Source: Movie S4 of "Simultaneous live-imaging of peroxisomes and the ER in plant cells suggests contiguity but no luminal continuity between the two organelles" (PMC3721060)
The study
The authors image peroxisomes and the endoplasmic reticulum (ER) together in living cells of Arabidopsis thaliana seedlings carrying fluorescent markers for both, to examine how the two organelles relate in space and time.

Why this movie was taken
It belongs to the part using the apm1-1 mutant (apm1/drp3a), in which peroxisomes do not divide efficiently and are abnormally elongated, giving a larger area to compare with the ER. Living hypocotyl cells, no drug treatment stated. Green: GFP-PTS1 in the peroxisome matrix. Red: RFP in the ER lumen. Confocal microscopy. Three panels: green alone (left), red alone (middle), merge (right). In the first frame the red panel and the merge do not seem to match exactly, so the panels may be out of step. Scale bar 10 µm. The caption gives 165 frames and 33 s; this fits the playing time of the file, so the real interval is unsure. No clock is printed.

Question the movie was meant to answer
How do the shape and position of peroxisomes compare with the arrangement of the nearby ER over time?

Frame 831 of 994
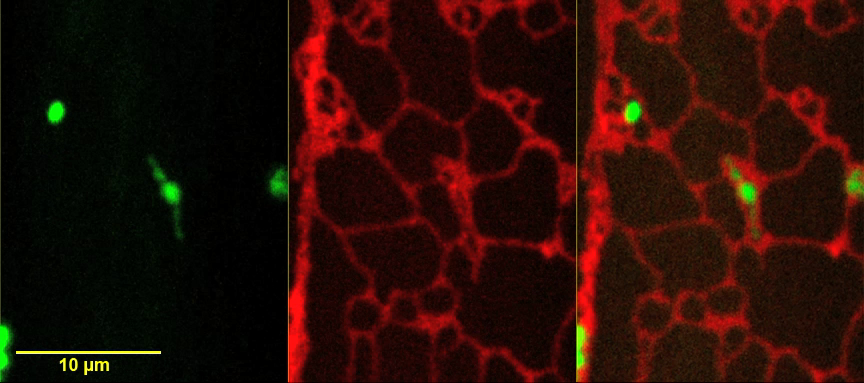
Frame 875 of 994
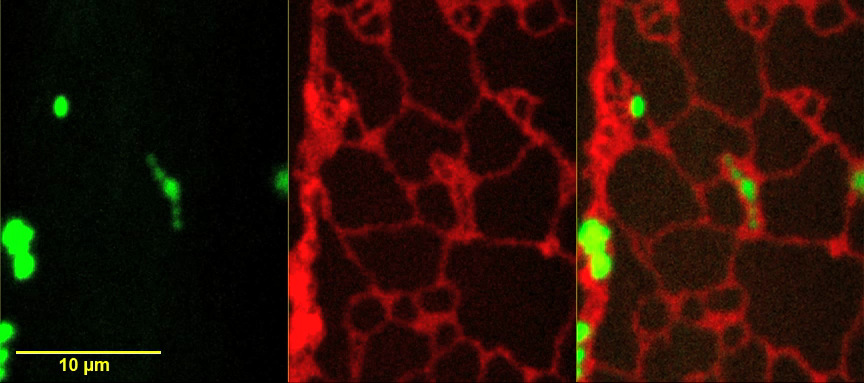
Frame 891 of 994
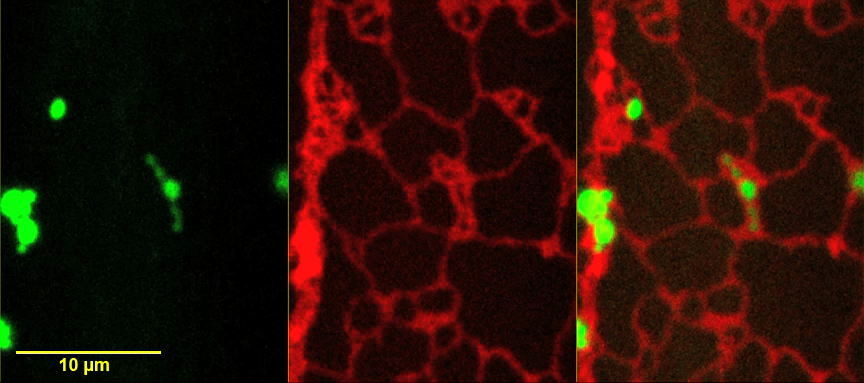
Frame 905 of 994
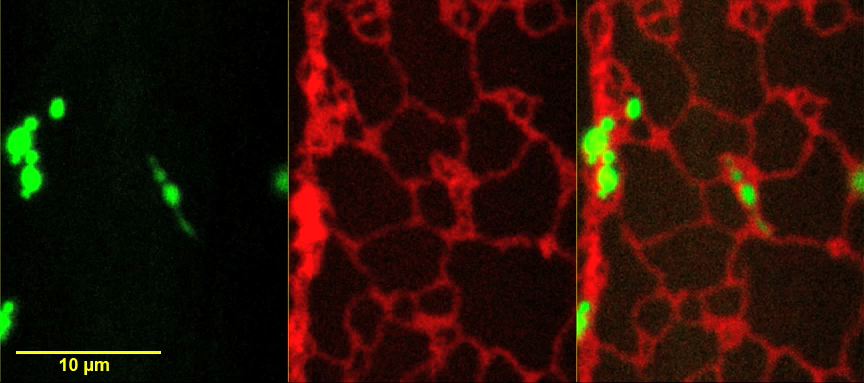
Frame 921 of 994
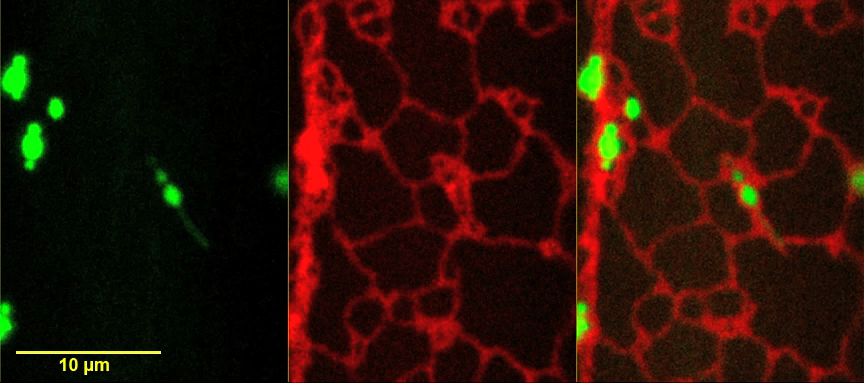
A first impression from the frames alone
ER tubule tip leads the peroxisome thread in two separate extension attempts, the second after a swing to a new line. Seen: in a first attempt (about 758-831) the thread grows along an ER band while a blind-ended ER tubule runs about 3 µm past its tip; both then shorten. At 905 thread and ER band swing together onto a new line, and by 921-951 both grow again, with the ER about 1.5 µm ahead before it crosses the mesh. By 983 the thread has stopped partway while the tubule persists. The order repeats, so it is less likely to be chance. Known: myosin can extend ER tubules and RHD3-type proteins fuse them. Inference: the ER may pioneer a path that the peroxisome follows through contact, or both may follow one actin bundle with the ER better coupled to it. The thread stopping on an intact tubule shows that adjacent ER is not sufficient for extension.

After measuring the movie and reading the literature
ER tubule tip runs ahead of peroxisome thread
In one plant cell, one peroxisome thread grew twice into an open mesh of the endoplasmic reticulum (ER), and in 2 of 2 attempts an ER tubule reached farther than the thread, though the ER clearly arrived first in only 1 of the 2.

Peroxisomes in the apm1 mutant put out thin threads. The first reader saw one thread grow twice into an open ER mesh with an ER tubule ahead each time. Before any cause is claimed, note what cannot be tested here: there is no actin marker, no loss of contact, no known interval, and no record of whether the channels were scanned together or in turn.

The file holds only 67 distinct images, and the red-alone panel runs one acquisition behind the merge. Moving organelles at the left and right show that the merge is paired correctly: green and red changes agree only there (0.18 against about zero), and red under newly arrived peroxisomes is 213-237 against 127-152. The central box, where the thread lies, gives no lag peak of its own.

With that pairing the ER reaches farther in 2 of 2 attempts. In the first, a new ER tubule was out at 6.0 µm while the thread was still on old ER at 2.85 µm; then ER reached 7.6 µm and the thread 4.2. The ER drew back 2.4 µm while the thread hardly moved, and a lead of 1.2-1.9 µm remained. The second is weaker. The tips were level at 905, and both had entered open mesh by 921, so which came first is unresolved. The lead was 0.6 and then 1.3 µm before the ER crossed. The thread tip at 921-951 lies within 0.3 µm (4 SD) of the ER tip one acquisition earlier, so this lead is about one acquisition, and a skew between channels of that size could produce it. It could not produce the standing leads of the first attempt or after 951. A dim tip is unlikely, since the thread is 12-40 background SD near its end.

What is seen is an order of tips in two events of one thread. That the ER guides the thread is inference; a shared actin bundle fits as well. A nearby ER tubule crossed a mesh with no peroxisome, so ER growth does not need the thread, and the thread stopped on an intact tubule, so adjacent ER did not suffice. Tip order could not be tested in the four other movies opened.

The idea is already in the source: its legend names the ER as the basis for this cluster's extension. Figure 4B, the only figure opened, appears to stop at the start of the first attempt. A 2009 paper on peroxules over ER-defined paths could not be opened. What remains new is the measured order and its looseness: real, small, and of a known kind.

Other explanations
1. Shared actin track with faster or better coupled ER, no guidance by ER (about 30%). For: both use actin-myosin (paper's discussion), and the order would look the same. Against: nothing here excludes it.
2. Timing skew within one acquisition (about 25% for the growth-phase lead of attempt 2; under 5% for attempt 1). For: that lead equals about one acquisition; Methods say 'simultaneous imaging' but not whether channels were scanned together or in turn; if red followed green, the ER would look ahead. Against: attempt 1 keeps its lead at 801-815 while the thread is still, and the crossed ER stays beyond the thread at 951-981.
3. Whole-frame panel mismatch in the merge (under 3%). For: the red-alone panel is late. Against: lag tests at left, right and oval, outlines.
4. Thread tip too thin or out of focus (about 7%). For: the thread dims as it extends. Against: 12-40 background SD near the tip.
5. Baseline: ER is everywhere, so it often lies beyond a tip. True for old strands (right thread), less so for new tubules in open mesh. No chance rate was computed.

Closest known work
Nearest opened: PMC3721060 itself. Same: ER as the basis for extension of this very cluster. Left as new: the measured tip order and distances in two events, loose coupling, and the panel offset.
Other opened passages: PMC4740372, peroxules extend and retract in tandem with neighbouring ER; no tip order found in the passages. PMC10726010, plastid stromules move with ER through contact sites, some tips independent of it. PMC8990311, apm1 peroxisomes enmeshed in ER. PMC4585081, ER dynamics shape mitochondria.
Not opened: Sinclair et al. 2009, Plant J 59:231, 'Peroxule extension over ER-defined paths' (seen as a reference; described); probably the closest of all, and it may already show ER tips ahead. PMC3091094, stromule branching with ER, not in the open collection. PMC11318672, abstract only, mitochondria hitchhiking on ER tubules.

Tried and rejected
Whole-frame mismatch as the cause: rejected for the merge. Sub-pixel jitter as a clock shared by the channels: no usable signal. Change correlation in the central box: no peak at any lag, so it neither supports nor refutes the pairing there. Right-hand thread as a third event: on an old strand at the panel edge, uninformative. S3, S5: too little resolution or ER contrast for blind tips. Values for path 2 before 905, and ER ends at the old junction (681-755, 845-905), are not counted as leads. My earlier wording that the lead is positive at every time point is withdrawn: at 905 it is 0.0.

